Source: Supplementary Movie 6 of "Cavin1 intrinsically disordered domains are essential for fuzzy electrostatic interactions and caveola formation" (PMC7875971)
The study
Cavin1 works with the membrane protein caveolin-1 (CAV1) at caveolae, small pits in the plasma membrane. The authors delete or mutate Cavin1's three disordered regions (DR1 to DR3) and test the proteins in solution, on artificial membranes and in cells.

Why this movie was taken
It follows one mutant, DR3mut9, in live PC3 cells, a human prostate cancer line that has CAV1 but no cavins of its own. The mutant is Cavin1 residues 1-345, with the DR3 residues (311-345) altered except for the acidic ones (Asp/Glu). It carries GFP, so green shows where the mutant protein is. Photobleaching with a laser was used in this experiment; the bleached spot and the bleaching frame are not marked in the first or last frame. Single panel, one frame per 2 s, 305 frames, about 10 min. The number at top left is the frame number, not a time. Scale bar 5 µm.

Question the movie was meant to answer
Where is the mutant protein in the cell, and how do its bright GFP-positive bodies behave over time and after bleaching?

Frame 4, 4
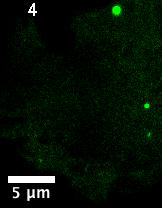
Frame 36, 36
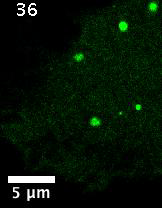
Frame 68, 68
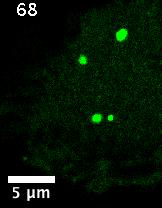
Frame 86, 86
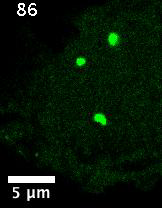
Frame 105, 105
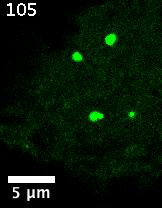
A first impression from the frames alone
DR3mut9 exchanges within minutes, but merged bodies do not round up. Seen: both bleached bodies are faint again by frame 9 and reach about 55% of their summed signal by frame 68. The first fused body is still oval more than 2 min later, the docked pair stays tapered from frame 76 to 305, and the upper pair keeps its waist from frame 154 to 305. All three joinings shorten within seconds and then stall. A simple low-viscosity droplet of this size would round much faster. Inference: molecules move through a viscoelastic or gel-like network, or exchangeable coats sit on vesicles that stick without fusing. The contrast between exchange and shape arrest in the same bodies is the firmest unexplained result here.

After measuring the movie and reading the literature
Joined Cavin1 mutant droplets often look unrounded
In one cell, three pairs of mutant Cavin1 droplets met and none became clearly round, but only one kept a visible waist, and a single image plane cannot tell stuck droplets from half-merged or tilted ones.

The tests that would decide the mechanism cannot be run on this movie: it has one plane, one colour, clipped pixels and no wild-type droplet control. What follows is one cell, two bleached bodies and three joinings.

Cavin1 DR3mut9, which cannot build caveolae, collects in bright cytoplasmic bodies. The authors call them liquid droplets because they recover after bleaching and 'fuse'. The first reader noticed that joined bodies do not become round.

Signal returns in both bleached bodies within a few frames. The reader's 55% can be reproduced from displayed pixels, but the bodies were clipped before bleaching. Fits allowing for clipping give about 34-47% at frames 61-70, and unclipped flanks 17-24%. The cytosol regains only about three quarters. One recovered body fits smaller than before, and an unbleached neighbour fluctuates, so a contribution from focus is not excluded. The return is consistent with exchange; no rate or plateau can be given.

Single bodies set the floor, with an aspect ratio of 1.16-1.19. The first pair shortens within two frames and then stays oval, ending at 1.24, not far above that floor. The lower pair falls from 1.53 to 1.34 while one partner is still brightening. Only the upper pair, one of three, keeps a waist, for 150 frames, and even there the ratio slips from 1.62 to 1.47. All three therefore change a little; 'stall' is too strong for two of them.

Simulated unfused spheres tilted 20-40 degrees look much like the upper pair, and a 60 degree tilt like the first. The upper pair may not share a neck at all. Vesicles with exchangeable coats seem less likely, since recovering bodies are centre-bright and the authors' electron micrographs show dense masses, but the ring test had no positive control.

Whole-body recovery and slow rounding are not contradictory: one reports exchange with the cytosol, the other bulk flow and surface tension. Condensates that coalesce slowly or merely adhere are my preferred reading, at about even odds; a gel network is untested. Durations are uncertain twofold, because the movie description says two seconds per frame while Methods and Fig. 8e fit one.

Fig. 8e already shows the waist at its last time point under the label of fusion. The nearest opened paper shows condensates joining without rounding while their protein stays mobile. Movie 3, of another mutant, shows lobed contacts by eye. What remains is a caution about the word 'fusion' and a possible example of a known behaviour.

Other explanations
(a) Docked, unfused bodies tilted in z, about 30%. For: simulated touching spheres tilted 20-40 degrees give length 17-21 px and waist 0.87-1.00, bracketing the upper pair (18 px, 0.91); a 60 degree tilt gives 13-14 px and aspect ratio 1.3-1.4, like DE. Against, for DE and BC only: both turn in plane and never return to contact length (maxima 15.3 and 15.5 px versus up to 18.5 and 17.6 px). The upper pair stays within a limited in-plane angle and single frames reach 20.3 px, within its 154-157 range, so tilt or mere docking is open there.
(b) GFP coats on vesicles that stick without fusing, about 7%. Against: recovery profiles are centre-bright and EM bodies are dense. The profile test had no ring-shaped positive control, and a cluster of small vesicles is not excluded by it; the EM is other cells.
(c) Apparent stall produced by saturation or continuing recovery, as the whole story, about 8%. It affects BC and the recovery value strongly; it should fill a waist, not make one (inference).
(d) Focus change or out-of-focus light as the main recovered signal, about 5%. Both bodies recover over tens of frames in centred profiles, but D varies and A fits smaller, so not excluded.

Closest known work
Papers were opened as passages around search words, not read whole.
PMC7968931 (opened), nearest: FUS-TIS condensates with network-forming RNA connect at contact sites, largely keep their shape and do not fully mix, while protein is mobile by FRAP; controls fully fuse within 90 s. Same: mobile protein with incomplete fusion. Differs: RNA-driven and shown in vitro by 3D imaging; no RNA evidence here. Left as new: only that a Cavin1 mutant in one cell may be another example.
PMC7875971 (source, opened): same movie; exchange and joining reported as fusion, non-rounding visible but not stated.
PMC8514506 (opened): condensates are viscoelastic, but network relaxation of tens to hundreds of ms there would not explain minutes of arrest.
PMC11788481 (opened): simulated arrest needs slow sticker exchange and fast exchange permits merger, which speaks against arrest by the exchanging molecules themselves.
PMC8924231 (not opened): maturation versus coalescence. PMC8613291 (not opened): slow nucleolar coalescence.

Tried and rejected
Could not be run: z tilt, content mixing, unsaturated recovery, wild-type control. Not run and no calls left: a ring positive control for the radial profile, two-disc fits on single bodies, tracking of Movie 3 pairs. Duplicate or splice check by frame differences: nothing flagged except the bleach jump. Two-disc fits are unstable for DE and BC (centre distance over radius sum 0.20-0.55 and 0.41-0.81 after contact) and are descriptive only; the upper pair stays at 0.61-0.84. Draining of the small upper lobe: fitted radius 4.0-4.6 px with no trend after the first docking frame (5.3), but A was still recovering. Synthetic pairs: merged spheres read as round, so the measurement can see rounding; partial merging and tilt cannot be told apart. My earlier statements that the upper pair is 'clean' arrest and that exchange is 'slower than it looks' are withdrawn: its aspect ratio falls slightly, and no rate was measured. No viscosity is claimed.

